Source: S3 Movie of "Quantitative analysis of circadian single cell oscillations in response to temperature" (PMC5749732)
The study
The authors image the light given off by single cultured mouse cells for many days, before, during and after repeated warm/cold cycles, and measure the period, phase and amplitude of each cell's circadian rhythm. They use ear fibroblasts and neurons of the suprachiasmatic nuclei (SCN, the central clock).

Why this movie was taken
It shows dispersed SCN neurons from 4-7-day-old PER2::LUC mice, in which luciferase reports the clock protein PER2. The text cites it for the high-density culture (about 220 glowing neurons per mm²); the caption does not give the density. The signal is bioluminescence, shown in green (apparently a display colour), brighter with more reporter. Single panel, 10x objective, 30 min exposure per image. Top right: recording time in days (9.66 at the end). Bottom right: culture temperature. The programme is six cycles of 10 h cold and 10 h warm (T20; 35 and 37°C), begun some days into the recording, with constant 37°C otherwise. No scale bar is visible in the frames supplied.

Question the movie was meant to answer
How does the light from individual SCN neurons change over days, and does the temperature cycle affect its timing or strength?

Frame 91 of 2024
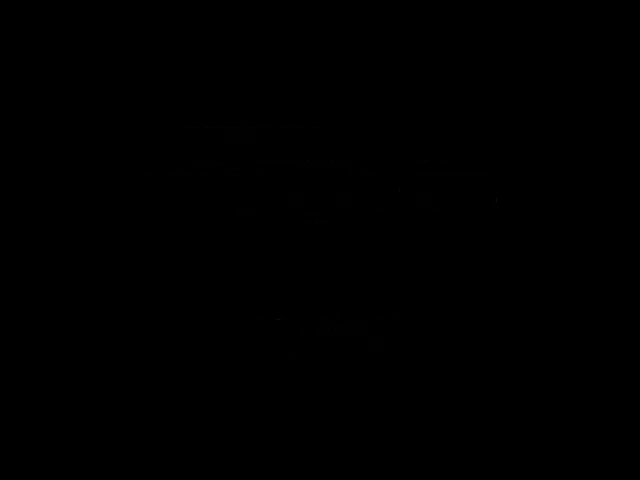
These SCN neurons each carry their own clock. CLOCK and BMAL1 switch on the Per and Cry genes, PER and CRY proteins accumulate, enter the nucleus and shut down their own transcription, and their phosphorylation and degradation let the next cycle begin, roughly a day later. In PER2::LUC cells luciferase is fused to PER2, so with luciferin each soma's light follows how much clock protein it holds. In the intact SCN, VIP, other peptides, GABA and electrical activity pull the neurons into a common phase. Dispersal breaks that wiring, though a dense culture may rebuild some of it. The experiment asks whether 35/37 °C cycles of 20 h, shorter than the neurons' natural period, can drag their PER2 rhythms into step or change their amplitude, and what phase remains when constant 37 °C returns. In other work the intact SCN resists temperature cycles that entrain peripheral tissues (PMC13645230).

The state of the clocks cannot yet be read. The opening title, which names a dense SCN dispersal and a 20 h cycle of 2 K, has just faded and no recording is on display: no soma, day counter or temperature is visible. The dark field is therefore a blank, not evidence of silent or synchronised neurons.

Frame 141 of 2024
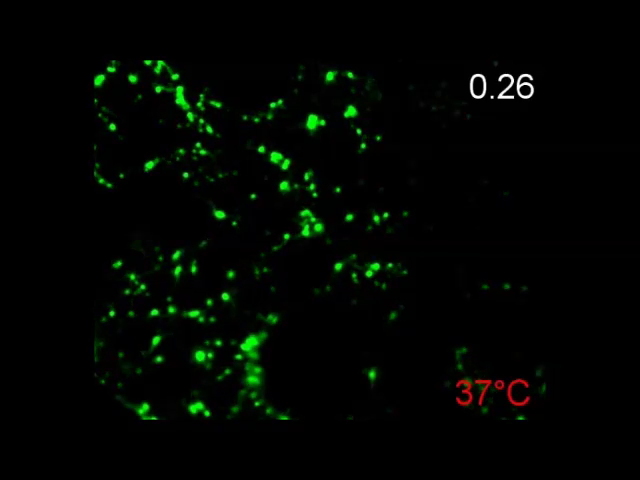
Most SCN neurons are losing PER2::LUC together. Over about five hours at constant 37 °C, from day 0.04 to 0.26, somata dim across the culture until the dense region gives less than half its starting light, and the large clump thins from a nearly continuous glowing mass into separate, weaker patches. Probably PER and CRY are holding Per2 transcription down while casein kinase 1 phosphorylation marks existing PER2 for degradation, so loss outruns synthesis.

The decline is not universal: a neuron isolated in the cell-poor gap brightens while its neighbours fade, and some somata barely change. So many cells share a falling phase, but not all. No temperature cycle has started, so this partial alignment probably comes from the medium change and handling, from coupling in the dense culture, or both. A settling luciferin signal could add to the fading, but would not by itself explain the brightening neuron. Only a later rise will show that this is rhythm.

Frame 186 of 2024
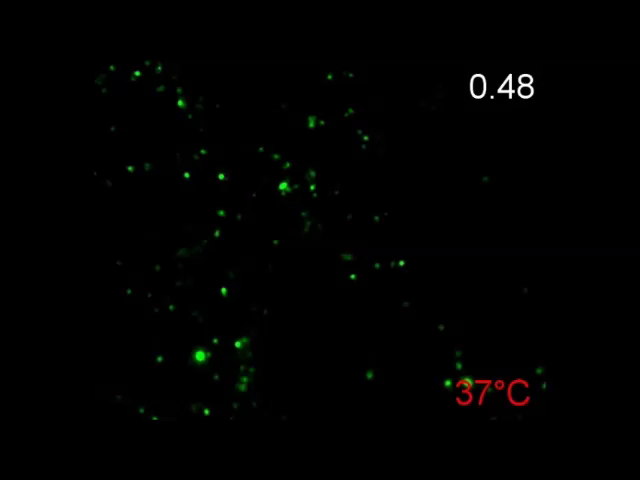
The shared fall has carried most SCN neurons close to a PER2::LUC trough. Somata dim steadily from day 0.26 to 0.48, and many drop below detection, including most of the large clump. The descent has now lasted about 10.5 h at constant 37 °C, roughly the falling half of a daily cycle. A smooth loss over hours suggests PER2 being degraded while its transcription stays repressed.

The exceptions show that the clocks are only partly aligned. A previously dark neuron lights up from about day 0.40, and a few in the sparse region on the far side of the cell-poor gap also brighten; these are probably entering a new PER2 rise. The isolated neuron that was brightening earlier now fades, so it apparently peaked hours after its neighbours. Opposite trends under one medium and temperature argue against luciferin loss or defocus as the main cause. One large soma stays bright throughout, perhaps from a different phase or a high baseline, though display saturation could hide a change.

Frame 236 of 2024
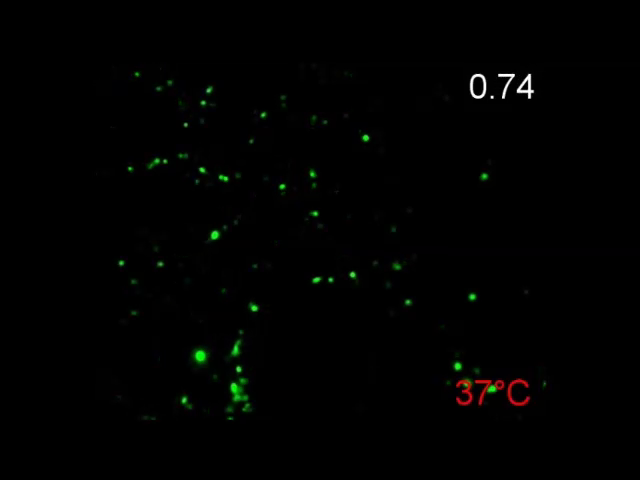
Many SCN neurons have now passed their trough and are building PER2::LUC again. As PER and CRY are cleared, CLOCK:BMAL1 is probably released from repression and Per2 transcription and translation outrun PER2 degradation. The large clump is faintest at about day 0.52–0.60, then brightens through day 0.74. This rebound without any temperature change is the rise the earlier notes were waiting for: the preceding fall was not just luciferin loss, although one full cycle is still needed to estimate period.

The turn is staggered. One neuron above the clump is already bright by day 0.52–0.56, two neurons beside the cell-poor gap appear from about day 0.60, and a row in the denser region emerges mostly around day 0.70. Others keep falling, including the isolated gap neuron, which disappears. Coupling, if rebuilt, has therefore not brought these clocks into one phase. The large bright soma still shows no readable rhythm.

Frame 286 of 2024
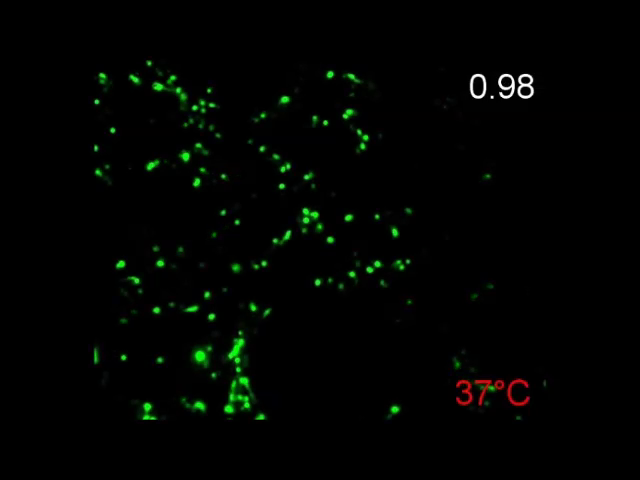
Most SCN neurons are now in a broad PER2::LUC rise, as Per2 transcription and translation probably outpace degradation by a wide margin. Over about 6 h at constant 37 °C, dark cells in the dense region light up one after another. A tight cluster in its middle emerges from about day 0.78 to 0.90, and others appear only by day 0.94–0.98. The clump brightens too. A second bright phase is thus arriving after nearly a day, which supports a circadian rhythm, though the peak is not yet clear. It only partly restores the start: by day 0.98 the dense region gives about a quarter of its day 0.04 light and fewer somata are visible. The first fall probably combined a clock decline with a one-time loss, such as settling luciferin or recovery from handling.

The early risers are already falling. The neuron above the clump that led the turn fades steadily from about day 0.78, and most neurons across the cell-poor gap dim together. These are probably phase-advanced clocks in which PER/CRY repression has returned. The sparse group's shared offset from the dense region could reflect local coupling, or chance in so few cells. Opposite trends under one medium and temperature rule out a culture-wide luciferin change as the whole cause.

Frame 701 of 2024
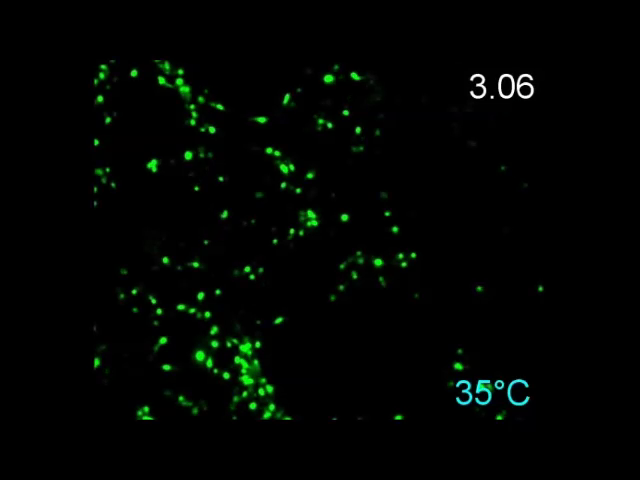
Most SCN neurons have kept a shared PER2::LUC rhythm of about a day through constant 37 °C, and the first cooling now falls on their rising phase. Their light peaks near days 1.12, 2.10 and 3.08 and reaches troughs near 1.58 and 2.60, so two full cycles of about 24 h separate this last trough from the first one near 0.58; PER/CRY repression and release is recurring. Peak light changes little between days 2.10 and 3.08. Independent clocks should slowly drift apart, so coupling may be helping, though two cycles is too short to prove it.

Cooling did not start the rise. The population passes its minimum near day 2.60 and some neurons are brightening by 2.70, before 35 °C begins at about 2.72. Cooling may still alter brightness through luciferase itself, so amplitude alone is ambiguous.

Synchrony is incomplete: an oval neuron and one across the gap glow during the trough, then dim as most rise. The large bright soma still shows no rhythm. The clump has spread into more separate somata, probably through cell movement.

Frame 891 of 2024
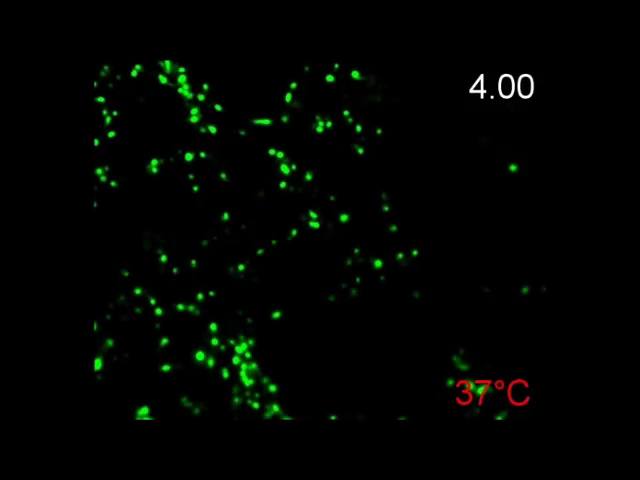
Most SCN neurons complete another PER2::LUC cycle, and the 20 h temperature programme does not yet control it. They dim between day 3.22 and 3.38, reach a trough near 3.56, and are bright again by 4.00, probably as PER/CRY repression deepens and then lifts. This trough follows the last, near 2.60, by about 23 h, close to the cycles before cooling and longer than 20 h, though one interval cannot exclude a small advance.

Temperature is not simply setting luciferase brightness: at 37 °C the cells are dim at day 3.38 but bright at 4.00, and at 35 °C they are dim at 3.54 but brighter by 3.84. The fall lies mostly in warmth and the rise in cold, but one such coincidence is not entrainment.

Phase differences persist. A group bordering the gap fades later and recovers incompletely, while an oval neuron again peaks in the trough, so probably neither coupling nor temperature has pulled it into step. The large soma remains steadily bright.

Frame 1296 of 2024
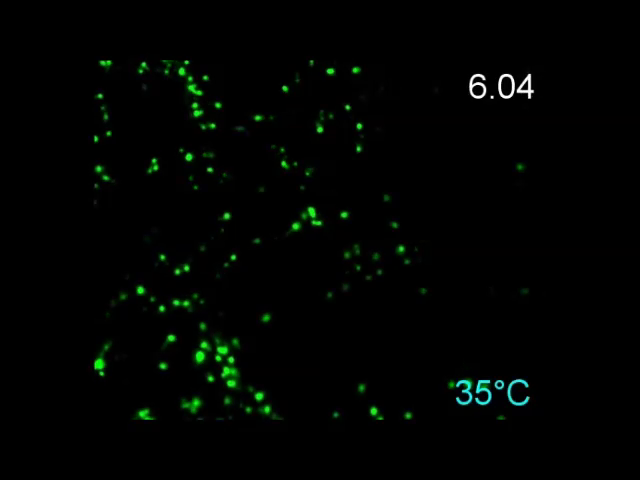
Most SCN neurons are still running close to their own daily period, so the 20 h temperature cycle has apparently not captured the population. The dense region reaches PER2::LUC troughs near day 4.50 and 5.60, about two days after the one at 3.56; clocks locked to 20 h would have been near a trough again at 6.04, when most cells are bright.

The relation to temperature has reversed. Before, the fall lay mostly in warmth and the rise in cold; now neurons fade in cold from 5.18 and brighten in warmth from 5.68. That earlier match was therefore passing coincidence. They are bright at 5.06 in 37 °C and at 6.04 in 35 °C, so heat is not simply driving luciferase.

The shared rhythm has become shallower. Peak light of the dense region drops by about a quarter from day 4.02 to 5.02, while the troughs are brighter than at 3.56 because more neurons now glow in them: cells at the lower end of the clump peak near 4.56 and 5.48, alongside a cluster across the gap, and phases within the upper dense region also spread. The temperature steps could be scattering phases, or unequal periods drifting apart; the movie cannot separate these. The gap-border group still lags.

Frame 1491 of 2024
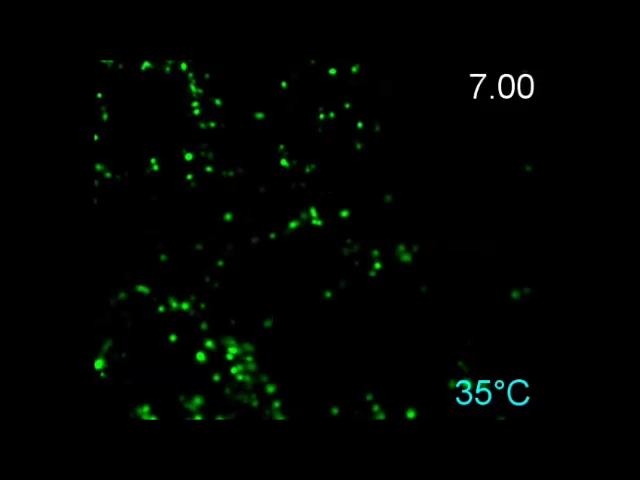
Most SCN neurons complete another near-24 h PER2::LUC cycle while the 20 h temperature programme slides past them. They fade from day 6.04, reach a trough near 6.56 and are bright again by 6.84–7.00. That trough comes three cycles after the one at 3.56, about 24 h each. Clocks locked to 20 h would instead have been low near 6.04 and 6.87, when most cells are bright. The trough now falls in 37 °C, whereas at 3.56 it fell just as cooling began, as expected if PER/CRY feedback keeps its own period.

At the same 35 °C, neurons are bright at 6.04, dim at 6.36 and bright at 7.00, so temperature does not dictate light output; a small effect on amplitude remains possible.

The majority rises almost as strongly as a day earlier, but alignment is still weaker than before the programme. Of about 33 bright somata in the trough near 6.54, roughly 15 are dim by 7.00, against about 4 of 17 after the trough at 3.56. They include a small group in the dense region, the oval neuron and two separate neurons across the gap. If coupling operates, it is not holding all cells in one phase. The large soma stays steadily bright.

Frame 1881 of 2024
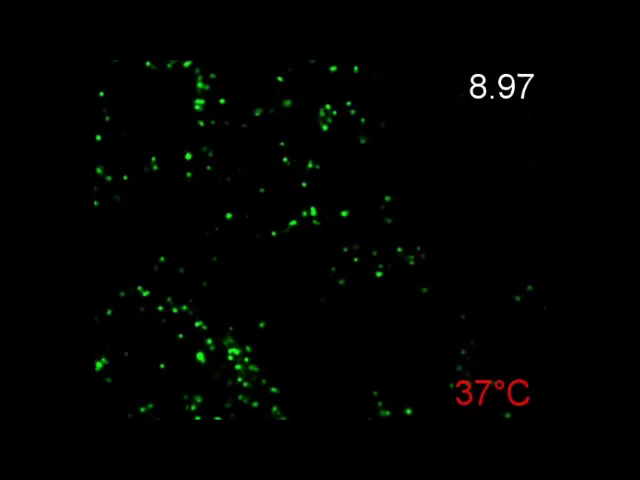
Most SCN neurons keep the same daily beat after the temperature programme, whose last cold phase ends at about day 7.22. At 37 °C they are bright near 8.00, fade between 8.11 and 8.49, reach a PER2::LUC trough near 8.56 and recover by 8.97. That trough is five cycles after 3.56 and eight after the first, again about 24 h each, so any lasting phase shift is at most a few hours.

This phase alone does not exclude entrainment, because six 20 h cycles equal five 24 h cycles; the troughs near 5.60 and 6.56 are stronger evidence. Peak light is falling, by nearly a fifth from day 7.00 to 8.00 and about a tenth more by 9.00. Troughs dim in proportion and the somata look sharper, not blurred, so less luciferin or reporter per cell is likelier than failing clocks or focus. Phases in the dense region have partly drawn together again.

A left-edge neuron in the dense region falls and rises early, and the gap-border group lags by 2–3 h. A lone neuron far across the gap, which peaked about 3–4 h before the majority from day 3.9 to 5.9, now peaks at 8.58 in the common trough. Its clock has therefore drifted, running nearer 22 h, so coupling does not hold every cell.

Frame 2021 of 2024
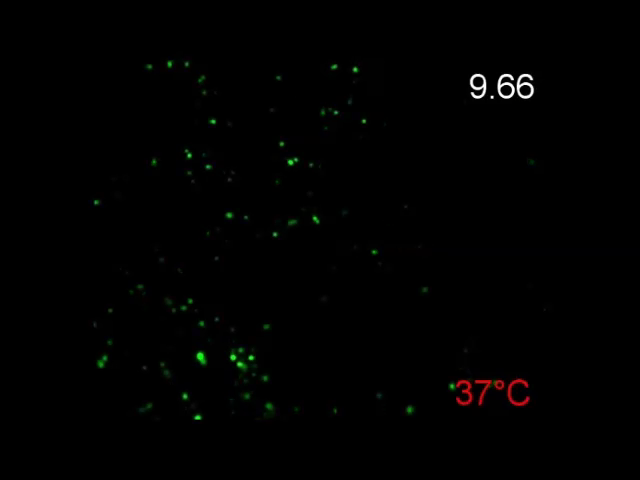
Most SCN neurons complete a further PER2::LUC decline at constant 37 °C and begin the next rise as the recording ends. They peak near day 9.00, fade through 9.43, reach a trough near 9.50 and are recovering by 9.66, probably as PER/CRY repression lifts again. This trough follows the last by about 23 h and the one at 3.56 by six cycles of about 24 h. Eight peak-to-peak cycles from day 1.12 to 9.00 average 23.6 h, so no 20 h rhythm or large phase shift remains after the programme, though small effects would be missed.

The left-edge cells lead again, dim by 9.21 and back by 9.66, while the gap-border group stays lit until about 9.33 and is still mostly dark at 9.66; that lag of about 3 h has hardly changed since the first days. Other offsets are not fixed. The lone neuron across the gap peaks again in the trough, at 9.46, having moved there over several cycles, and the oval neuron, long opposite to the majority, now peaks about 5 h before the trough. Their shorter cycles suggest that any coupling is too weak to capture them. The large soma remains bright without a readable beat, its centre close to the display limit.

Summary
Each SCN neuron runs a PER/CRY feedback loop: CLOCK:BMAL1 drives Per2, and PER and CRY then repress it until they are degraded. PER2::LUC light reports this clock protein. At constant 37 °C, most neurons dimmed from day 0.04 to a trough near 0.58, then rose to a peak near 1.12 at only about a third of their starting light. They kept cycling, with peaks near days 2.10, 3.08, 4.02, 5.02, 6.04, 7.02, 8.00 and 9.00, 23.6 h apart on average. The rhythm continued through six 35/37 °C cycles, which began at about day 2.72 and whose last cold phase ended near 7.22.

Alignment was partial and changed. Most cells rose together early on, but phases spread between about days 5 and 7, when more neurons glowed in the common trough, and partly drew together again afterwards. The gap-border group kept a lag of 2–4 h, whereas a few other cells drifted against the majority. Coupling, a shared start and similar periods could all contribute to the common phase. Somata also moved, most obviously as the large clump loosened between days 0.74 and 3.06.

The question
The movie answers the timing part for most cells: the 20 h programme does not visibly entrain them. During it, summed light from the dense region follows a 23.8 h rhythm that explains most of its variation, and a 20 h rhythm explains almost none. Of 41 neurons that could be followed and were clearly rhythmic then, the median period was about 23 h and only one lay near 20 h. Frames 701–1491 show why: the same daily phase meets different temperatures. The fibroblast movie of the same paper shows what entrainment looks like: its summed light takes on a 20.1 h rhythm during the programme. Those cells received a 4 K cycle rather than 2 K, so the contrast is not purely one of cell type. Frames 1881 and 2021 show a near-daily rhythm afterwards, with no large lasting phase shift.

Strength is less clear. Peak light stayed level through day 4.02, fell by about a quarter by 5.02 and continued to fall after the programme, to about half the day 4.02 value by 9.00. Phase spread, loss of luciferin or reporter, and luciferase's own temperature sensitivity could all contribute. Without a constant-temperature or low-density SCN culture in this movie, neither a temperature effect on amplitude nor the role of coupling can be isolated.

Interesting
1. Some cells drift instead of keeping a fixed offset. A lone neuron across the gap leads the majority by 3–4 h at days 3.9–5.9 but peaks in their trough by 8.58, a period near 22 h, while an oval neuron stays nearly opposite and slowly advances. In other work two SCN neurons sharing a microisland also drift apart with different periods (PMC6892917). These cells may lack effective coupling, or the temperature steps may shift them. I am confident of the drift, unsure of the cause. Repeat at constant 37 °C, and block VIP receptors or firing, to see whether more cells drift.

2. The phases spread during the programme and then tighten. Phase alignment in the dense region, on a scale where 1 is perfect, falls from about 0.65 to 0.45 at days 6–7 and returns to about 0.6. Temperature may scatter phases and coupling restore them, or unequal periods may diverge and realign by chance. I am fairly sure of the spread. A parallel dense culture held at 37 °C would decide.

3. The large soma stays bright without readable rhythm. Its centre is near the display limit throughout and only its halo shrinks, so a rhythm could be hidden. It could be a stalled clock or a tight cluster of cells out of phase. Confidence in arrhythmicity is low. Raw counts and a nuclear stain would separate these.

4. The clump does not go dark when its kymograph bands vanish around days 5–6.5. It still glows at each peak, and its lower end also glows in the troughs near 4.56 and 5.48, so cells have mostly left the sampled line. Its peak light does fall by about a third from day 4.02 to 5.02, perhaps through phase spread, reduced reporter or death. Track somata with a constitutive nuclear label and a viability dye.

